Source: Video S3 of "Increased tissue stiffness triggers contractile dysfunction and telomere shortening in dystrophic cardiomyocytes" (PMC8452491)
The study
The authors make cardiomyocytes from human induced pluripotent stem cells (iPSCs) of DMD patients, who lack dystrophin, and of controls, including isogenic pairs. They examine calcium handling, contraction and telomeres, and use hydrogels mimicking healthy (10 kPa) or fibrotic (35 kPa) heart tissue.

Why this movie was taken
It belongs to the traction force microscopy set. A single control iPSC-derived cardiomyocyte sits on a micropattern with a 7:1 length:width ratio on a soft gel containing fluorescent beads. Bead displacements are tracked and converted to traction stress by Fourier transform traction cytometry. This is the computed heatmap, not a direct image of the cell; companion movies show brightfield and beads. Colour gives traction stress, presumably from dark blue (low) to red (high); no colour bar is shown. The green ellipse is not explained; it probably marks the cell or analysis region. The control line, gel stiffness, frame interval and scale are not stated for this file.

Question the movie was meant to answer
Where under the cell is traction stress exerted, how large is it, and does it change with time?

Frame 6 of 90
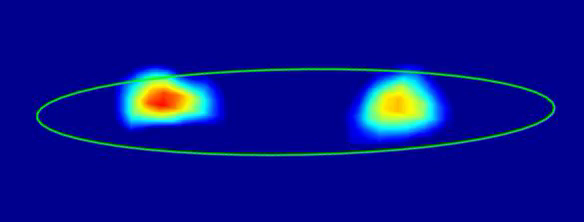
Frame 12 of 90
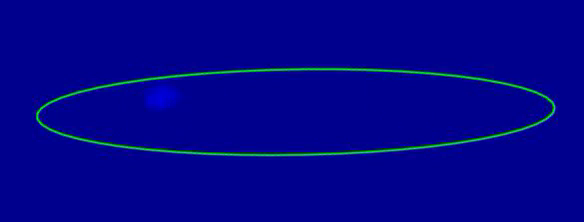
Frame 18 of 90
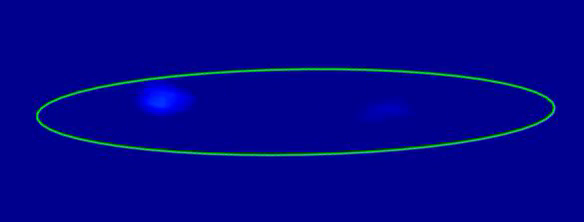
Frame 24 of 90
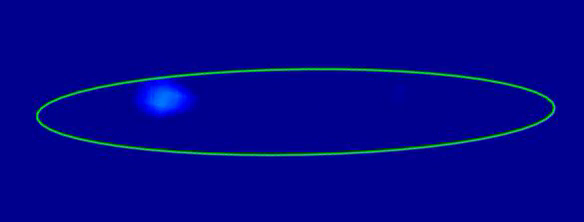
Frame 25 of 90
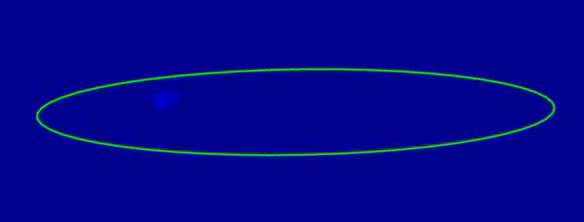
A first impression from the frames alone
Centre-facing shoulder loads with the beat but releases before the core (spatial hysteresis). Seen: at similar core stress within one beat, the weaker site reaches well toward the cell centre during the rise (frame 71) and is clearly shorter just after the peak (frame 73). The same holds for frame 31 (shoulder, modest core) against frame 34 (little shoulder, much higher core), frame 58 against 61, and frame 84 against 87. The stronger site shows no matching change. Losing the shoulder while the core bears more stress argues against a display floor, and repetition over beats argues against random noise. Inference: inner adhesions may be pulled by myofibrils that activate or release earlier, the cell may shift load outward as it re-lengthens, or the gel or cortex may be locally viscous. A map that is only a scaled copy of one twitch would not show this, so a single-amplitude contractile dipole does not fully describe the cell.

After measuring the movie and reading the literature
Heart cell's inner grip lets go early
In one beating human heart muscle cell, the part of its right-hand grip nearest the cell centre pulls on the gel early in every beat and fades before the main grip, while brightfield shows different stretches of the cell shortening one after another rather than together.

What could not be tested comes first: there are no sarcomere or calcium images, so the cause is unknown. One test also came out against a simple reading: raw beads do not single out the inner right flank.

The pixel observation holds for this one cell. At equal core stress the inner shoulder of the right patch is stronger on the rise in all seven beats (ratio 1.70); its outer flank (1.03) and the left inner flank (1.08) show no consistent loop. In three of seven beats the shoulder weakens while the core still strengthens, so thresholding a scaled map cannot explain it.

The bead movie asks whether this comes from the stress reconstruction. Right inner displacement falls from 0.48 of core before peak to 0.26 after, in seven of eight beats, while a simulated scaling contraction gives 0.35 and 0.36. But outer flanks on both sides also broaden on the rise, one left-outer and one far-right window significantly, and the left inner flank weakly. Beads therefore show that the contraction is not one scaled pattern; the one-sidedness rests on the heatmap.

Brightfield gives the likeliest reason. It registers to the bead field within one pixel. The segment from mid-cell to the inner right shoulder shortens first and is longer than at rest two frames after peak in seven of seven beats, while the left segment is still short. The same measurement on a simulated scaled contraction never goes negative. The over-stretch is strong in the upper half of the cell and weak or absent in the lower half, where the shoulder lies; early shortening is present in both. Sequential shortening is thus well supported; that it makes the shoulder is inference, about even odds.

A second cell, with DMD, also moves in sequence in heatmap, beads and brightfield, with different geometry. In its heatmap the right flank peaks two to three frames before the core in five of five beats, though beads under the far right flank barely move. Two cells, one per genotype, say nothing about disease.

The traction sites sit near the cell tips in brightfield; the green ellipse is probably a larger analysis window (inference).

Fig. 3, the text and the mmc1 supplement report whole-cell values only. Sarcomere tug-of-war with late over-lengthening on patterned gels is known (PMC13574337). What remains is a beat-locked, segment-scale example with a traction counterpart: a new case of a known kind.

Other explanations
- Display floor or colour clip: against, shoulder falls while core rises in 3 of 7 beats and beads show a rise/fall difference. 3%.
- FTTC regularisation: a fixed linear inversion cannot make a loop from scaled displacements (established); beads are not scaled. But the one-sidedness, seen only in the heatmap, could be shaped by it. 8%.
- Blur or tracking bias: scaled nulls with blur give no difference; a tracking bias not in the simulation could explain the broad flank effect. 8%.
- Gel viscoelasticity: should act everywhere and delay release rather than hasten it; the general flank effect in beads keeps it alive, the brightfield over-stretch does not follow from it. 6%.
- Adhesion slip at the inner site: early release, but does not predict right-then-left mid-cell motion. 8%.
- Tilt, thickening or refocus in brightfield: could bias flow, especially as upper and lower halves differ. 10%.
- Rolling shutter: would need a several-frame left-right lag; measured 0.0-0.4 frame. Under 2%.
These overlap, so they need not sum to one.

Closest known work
Nearest: PMC13574337 (opened, passages; eLife 2026): hiPSC-CMs on micropatterned 5-85 kPa gels; sarcomeres in series desynchronise, compete, and some over-lengthen late in contraction while the whole stays smooth; heterogeneity ranges from static to stochastic. Same: unequal shortening within one cell, late over-stretch. Different, and what is left as new: a segment tens of pixels long repeats its order every beat (7 of 7), with a matching rise/fall loop in the traction map.
PMC11208611 (opened; CONTRAX): same kind of TFM pipeline, crop larger than the cell; passages read give traction as a trace over time.
PMC3357596 (opened): bead TFM at 3.75 fps; no within-cell order in passages read.
PMC12736740 (opened): force and calcium in clusters; no traction map.
PMC9299844 and PMC10716988 (abstracts only): monolayer and ventricle analogues.

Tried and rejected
- Near-identical frames: rest phases only.
- Left site as clean negative control: holds in the heatmap, not in raw beads.
- Bead specificity to the inner right flank: tested, failed.
- Bead centroids per beat: right inner leads in 8 of 8, -0.11 to -1.8 frames, too noisy to rely on.
- Early downward shift of both patches in rise-minus-fall maps: visible, near the masked line, not pursued.
- Total image difference as a beat trace: dominated by noise and compression.
- Weak spot below the cell at frames 7, 20, 73: not followed.
- DMD right-flank lead: large in the heatmap, but beads at x 310 move only 0.1-0.2 px and at 334 or beyond at most 0.05 px, so its match to raw motion is partial.

